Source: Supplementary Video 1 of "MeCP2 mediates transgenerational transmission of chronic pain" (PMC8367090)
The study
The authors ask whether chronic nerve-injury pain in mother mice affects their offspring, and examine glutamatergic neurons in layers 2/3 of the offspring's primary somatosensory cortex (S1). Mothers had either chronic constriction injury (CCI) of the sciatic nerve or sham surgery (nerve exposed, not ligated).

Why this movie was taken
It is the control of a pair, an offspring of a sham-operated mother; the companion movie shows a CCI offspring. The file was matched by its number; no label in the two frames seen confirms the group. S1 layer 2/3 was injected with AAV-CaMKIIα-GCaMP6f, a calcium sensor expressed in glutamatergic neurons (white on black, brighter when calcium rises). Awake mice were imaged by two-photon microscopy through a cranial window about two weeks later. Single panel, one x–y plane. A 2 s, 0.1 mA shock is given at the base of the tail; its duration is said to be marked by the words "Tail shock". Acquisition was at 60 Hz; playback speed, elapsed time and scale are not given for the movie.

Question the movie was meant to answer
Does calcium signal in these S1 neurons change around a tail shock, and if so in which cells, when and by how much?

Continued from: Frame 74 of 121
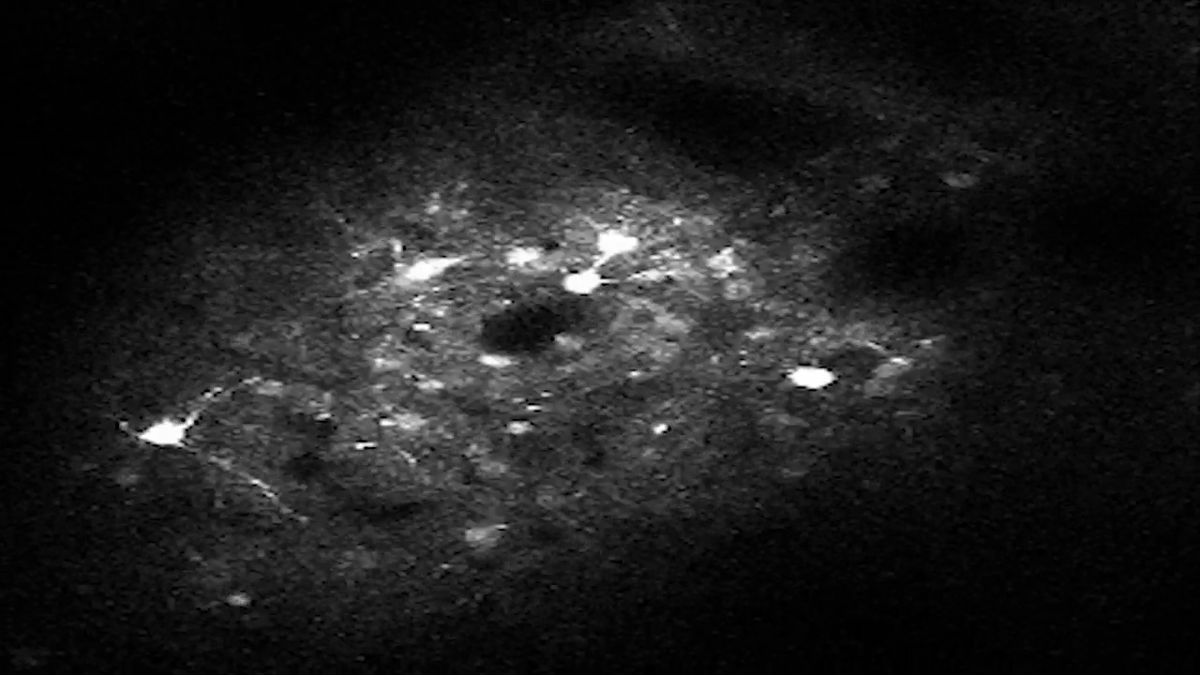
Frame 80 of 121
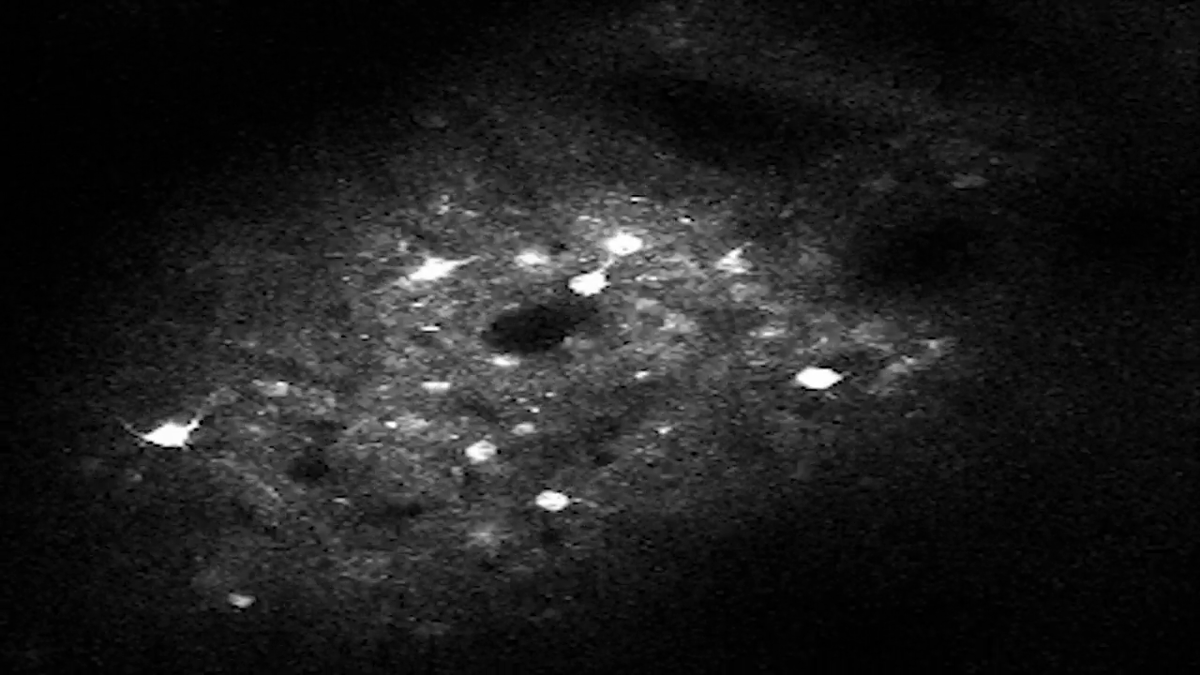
Two of the three neurons below the vessel light up again, and a second round of firing is at least as likely as a return to the focal plane. Both were dim or absent until the last step, then appear together as compact, bright somata in the places they occupied during the shock. Shared synaptic input could make them fire together. At that same step the vessel and upper somata slide slightly the same way, the soft patch below the pair dims, and the link between the two brightest upper somata thins, so focus may contribute. However, the slide is only about an eighth of a soma's width, the unlabelled texture around the cells changes no more than in quiet steps, and the third neuron, close beside the upper one and bright with them during the shock, does not return. A plane moving back should probably have restored all three.

The bursting outer neuron keeps a bright soma while its long beaded dendrite fades in two steps, the first with a slight change in the vessel's outline. Dendritic calcium may be clearing sooner than the saturated soma reveals, or the branch may leave the plane. The haze remains about a quarter above its pre-shock level, but no group-wide somatic response appears.

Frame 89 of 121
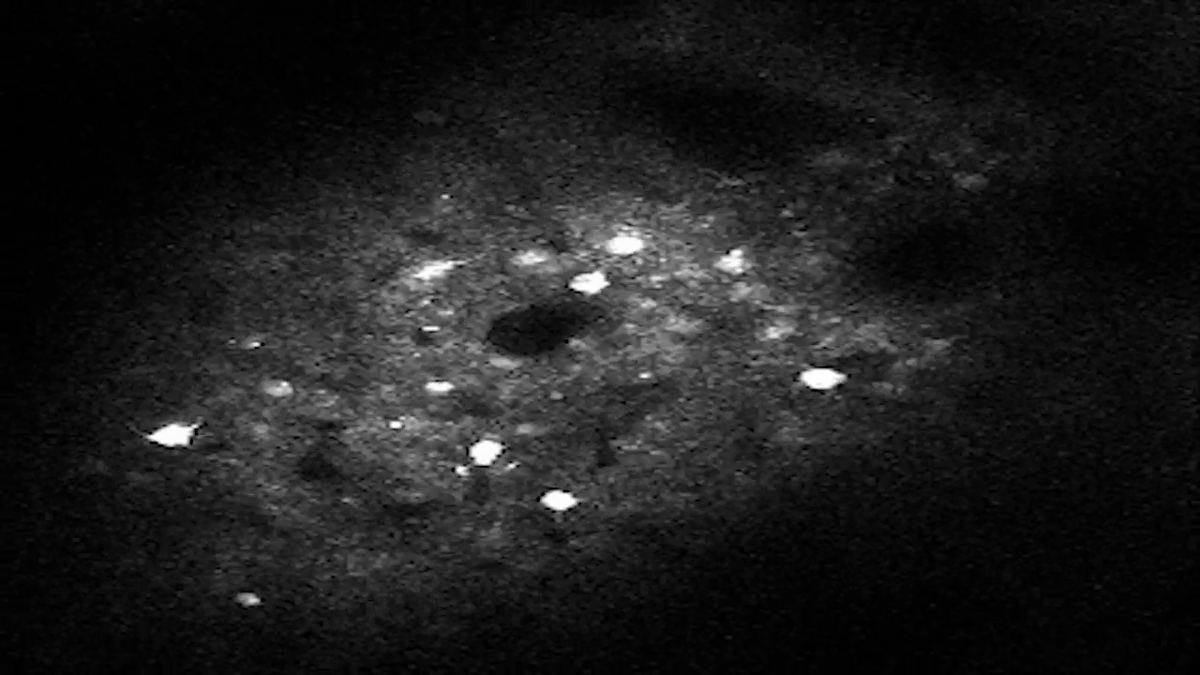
The two neurons below the vessel gain calcium signal after the shock, and firing probably contributes most, with a better-aligned focal plane possibly helping. Each soma still had a mottled, darker centre, then filled in within one step, and the upper cell gained short stubs that are probably basal dendrites. Spikes would raise calcium in soma and dendrites together. Both cells change at once, a row of puncta appears nearby, and the soft patch beneath them fades, so a small shift of plane remains possible. Both then stay bright rather than decaying, which suggests repeated firing, with the display saturated.

Elsewhere, fine processes are lost while most somata remain. The link between the two brightest upper somata breaks only in the last step, and the elongated soma beside them dims. Branches near bright cells at both margins shorten or fade. Dendritic calcium could be clearing while saturated somata hide any decline, or the plane could be drifting slightly; the frames do not separate these. The cell at the vessel's lower edge, saturated until the shock, continues a slow fade that began after it and is now only a dim patch. The haze stays raised, but there is still no group-wide somatic response.

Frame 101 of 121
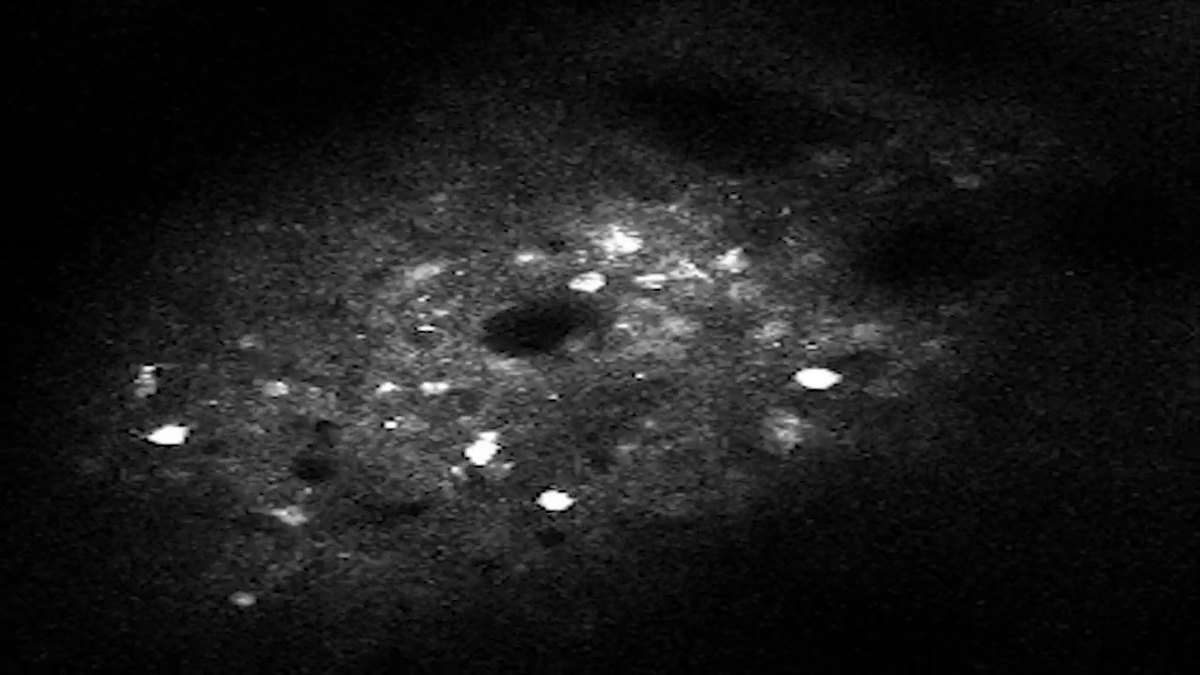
Layer 2/3 activity stays local after the shock, and the clearest candidate for a calcium rise is the neuron below the far bright cell. Its soma emerges as a faint patch early in the interval, builds over several steps and ends mottled and brighter, while nearby somata hold steady. Repeated spikes could add calcium this way, but slow depth drift could do the same.

In the last step, a soma beside the outer bright neuron and another nearer the lower edge appear, dendrite-like threads light up between the upper somata, and the brightest upper soma turns ragged with fine branches around it. These cells and processes may be firing. A slightly different plane could contribute, but the tissue does not slide at this step, so movement is not needed to explain it.

The two neurons below the vessel stay bright throughout, the upper one gaining an adjoining process. They had been dim before the shock and again between frames 72 and 78, so continued firing with the display saturated looks likelier than a single burst or a permanently high resting signal. The haze is slowly subsiding but is still about a fifth above its pre-shock level. No group-wide late somatic response appears.

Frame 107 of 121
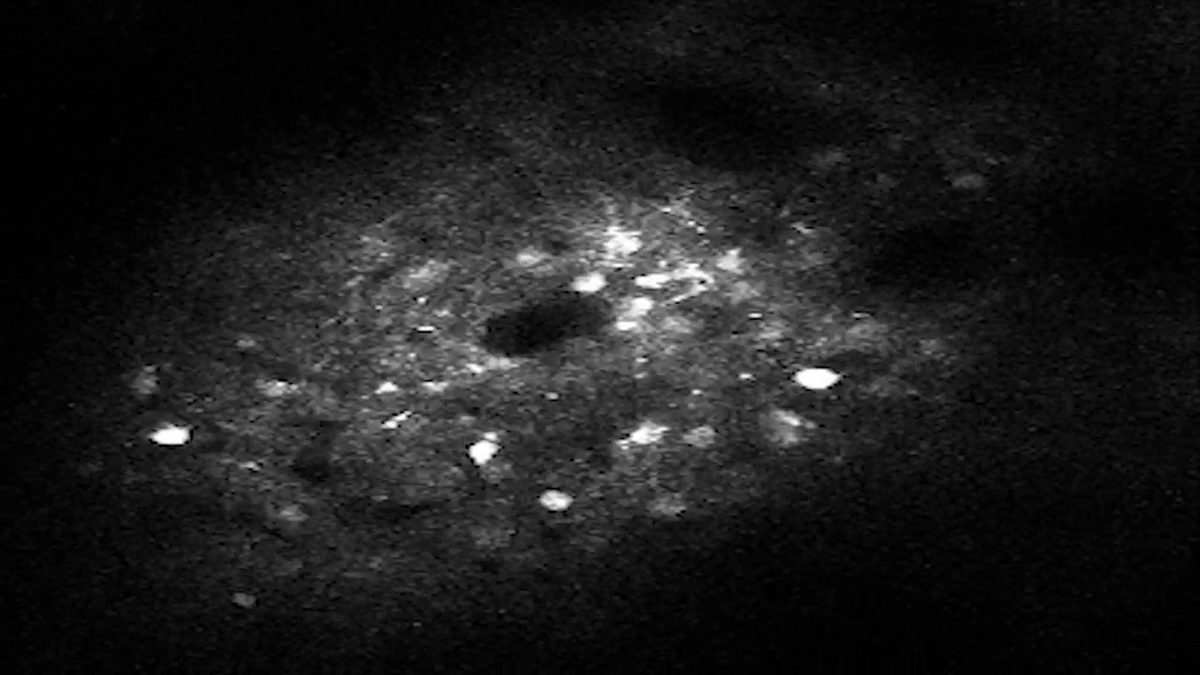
A neuron between the pair below the vessel and the cell below the far bright cell probably fires. It first appears as a faint, streaked patch, then brightens sharply in the last step with a short process attached, while a dimmer soma emerges beside it. Spikes would raise calcium in soma and process together. In that same last step two compact bodies light up at the vessel's edge toward the far cell, and threads between the upper somata sharpen. The vessel's outline lengthens slightly, so the plane may have moved a little in depth, but the tissue no longer slides, and tissue movement is not the main explanation.

The lowest neuron below the vessel meanwhile turns from solid white to dimmer and mottled, and a soma near the lower edge fades. Calcium clearance fits a cell that had been bright for many images and is now regaining its visible nuclear shadow. Because it can dim, saturation does not rule out changes in its calcium. Some cells gaining while others lose signal is what staggered firing looks like in this field; it is not a coordinated late response to the shock.

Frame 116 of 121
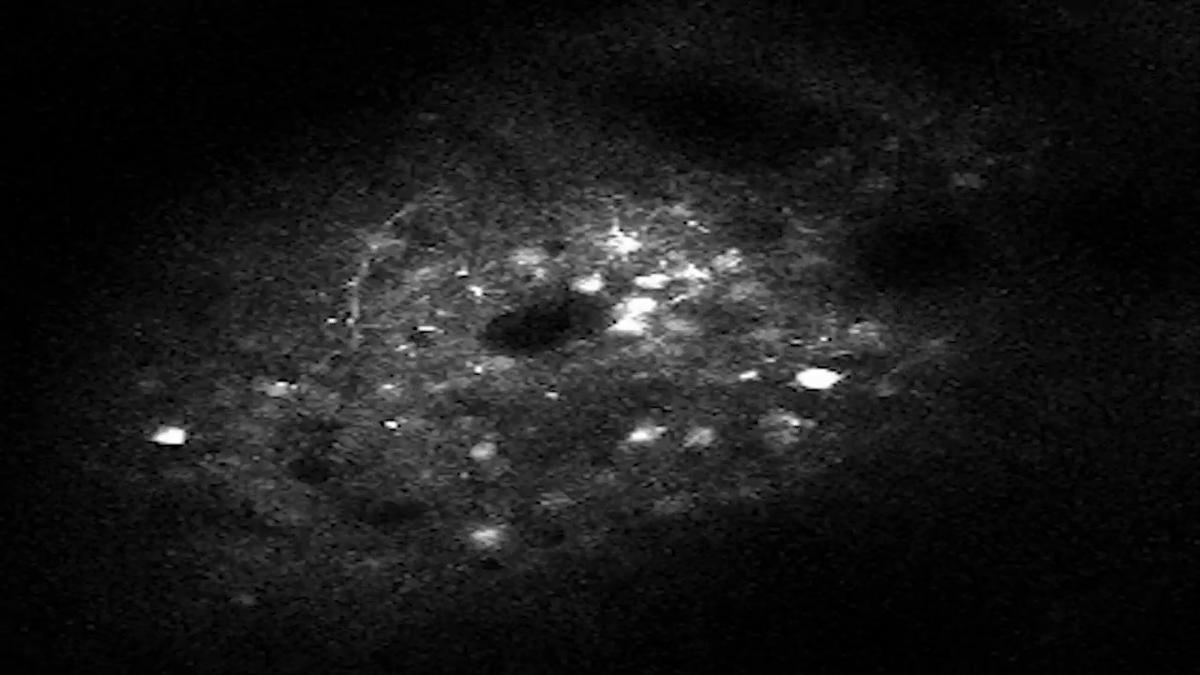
Calcium is probably clearing from several layer 2/3 neurons while others still fire, as the field settles after the shock. The two neurons below the vessel lose signal smoothly over several steps: the upper goes from solid bright to a small, dim soma, and the lowest fades into the haze, losing half its excess in about two new images. Because GCaMP6f is dim at rest, a quiet cell can disappear without leaving the plane. Meanwhile, a soma just beneath them emerges, brightens, then begins to ease. The tissue does not slide in this interval. A long, thin process coming into view on the outer-group side as nearby puncta vanish could be a dendrite or axon filling with calcium, or one entering a slightly different plane.

The best candidates for firing are the two bodies at the vessel's edge toward the far cell. They brighten in one step, nearly merge and stay bright while the vessel changes little. The dimmer soma beside the recently emerged neuron rises, then eases back, as a brief calcium transient might.

The diffuse haze falls across the field to within about 5% of its pre-shock level. So the broad signal that rose during the shock is ending, while single cells remain active.

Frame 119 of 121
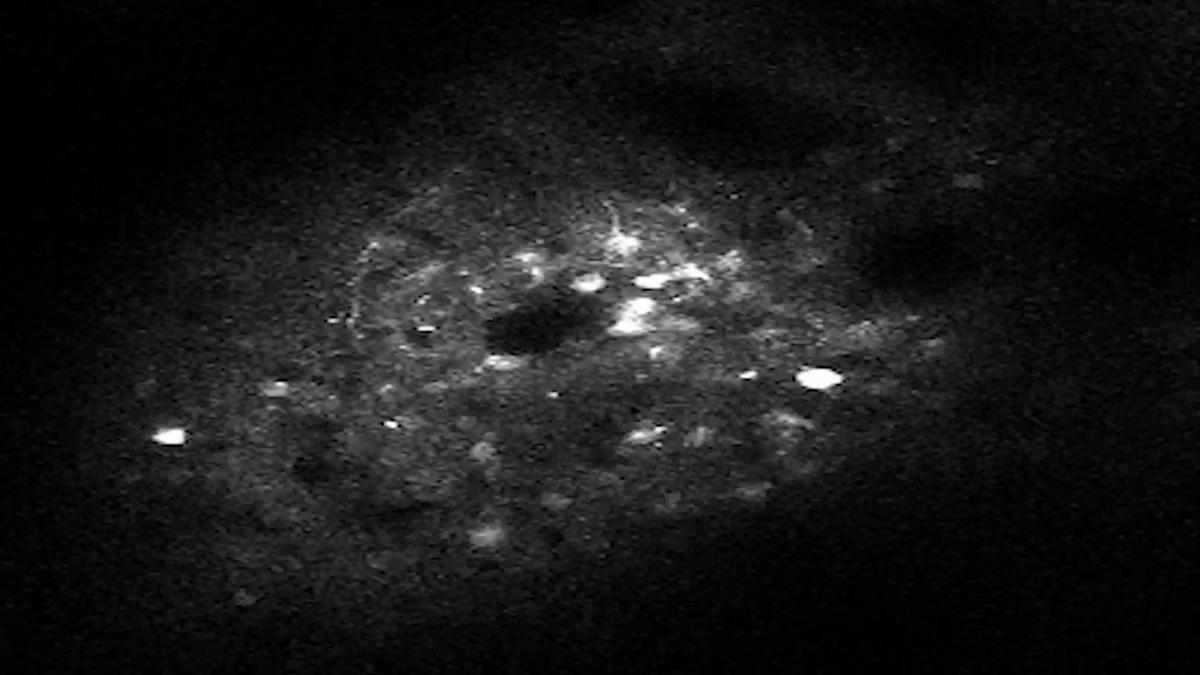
The neuron at the vessel's lower edge is the best candidate for firing as the movie nears its end. It sits where the saturated cell lay before the shock, had faded to a faint patch, and brightens again in a single new image. Spikes could load its cytoplasm with calcium this fast. A smaller body also emerges below the bright pair at the vessel's edge.

Elsewhere, calcium is probably still clearing. The small soma below the vessel, the one beneath it and the recently emerged neuron with its neighbour all dim, but each continues a decline already under way rather than changing suddenly together. Over the same step the vessel's outline thickens, the long process on the outer-group side breaks into faint pieces, and the soma above the vessel splits into compact bright parts. A small change of plane could add to these, although the tissue does not slide.

The vessel-edge pair stays bright, so repeated firing or a high resting signal remains possible. The haze has returned to about its pre-shock level, and no group-wide late somatic response appears.

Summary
Layer 2/3 pyramidal neurons admit calcium when they spike, and GCaMP6f turns that calcium into brightness. Times are frame numbers; a new image appears only every third frame. Before the shock (frames 1–34), somata and processes brighten and fade out of step, as in spontaneous cortical activity. The label shows from frame 35 to 55. During it, processes beside the vessel brighten while many somata dim. The tissue then slides by about half a soma's width (frame 47), and the haze between cells, mostly neuropil, reaches about a third above its pre-shock level almost everywhere. Three neurons below the vessel become bright (frames 50–53), and a soma above it brightens as the label ends (frame 56). Afterwards, an outer neuron and its beaded dendrite light up (frame 65), followed by somata above the vessel (frame 74). Two of the neurons below the vessel fade by frame 74, return (frame 80) and fade again by frame 116, while cells at the vessel's edge brighten (frames 107–119). The haze falls back to its pre-shock level by the end. Movement complicates frames 44–60 most; later, sideways motion is small and the unlabelled texture is about as stable from image to image as before the shock, though small depth changes remain possible.

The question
Partly. The diffuse signal rises across the field during the shock and decays slowly, but its first small rise (frame 32) precedes the label and its main step coincides with the slide, so shock input, arousal and movement are not separated. Somata show no synchronous burst: the best candidates are the processes beside the vessel (frames 38–47), the neurons below it (frames 50–53), the soma above it (frame 56) and the outer neuron (frame 65). In the companion movie of a CCI offspring, many somata and dendrites become very bright together in the first image after its label, so a field-wide burst would have been visible here. One trial in each of two animals cannot show an effect of maternal injury. Reliable latencies and somatic amplitudes cannot be measured: the label covers seven new images here but three in the companion, although both shocks should last 2 s, and several somata saturate. No label confirms this animal's group.

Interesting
First, the haze rises by about a third during the shock and stays about a fifth higher until around frame 100, well after most of the slide has reversed. Lasting arousal may keep axons and dendrites active. I am confident of the rise, moderately so that calcium contributes; a new depth could raise it too. Pupil and body tracking with a calcium-independent red marker would test it.

Second, the outer neuron brightens with its long, beaded dendrite just after the shock (frame 65), and by frame 89 keeps a bright soma with little dendrite. Spikes may invade the dendrite during a burst, and its calcium may clear first while the saturated soma hides any fall. I am moderately confident of firing, less so of the dendritic part. Fast volumetric imaging at lower gain would test it.

Third, two neurons below the vessel rise and fall together twice (from frames 50 and 80), decaying smoothly each time, while their close neighbour joins only the first round. They may share input. I am moderately confident of firing rather than focus; repeated trials with z-stack registration, and paired recording, would test both.

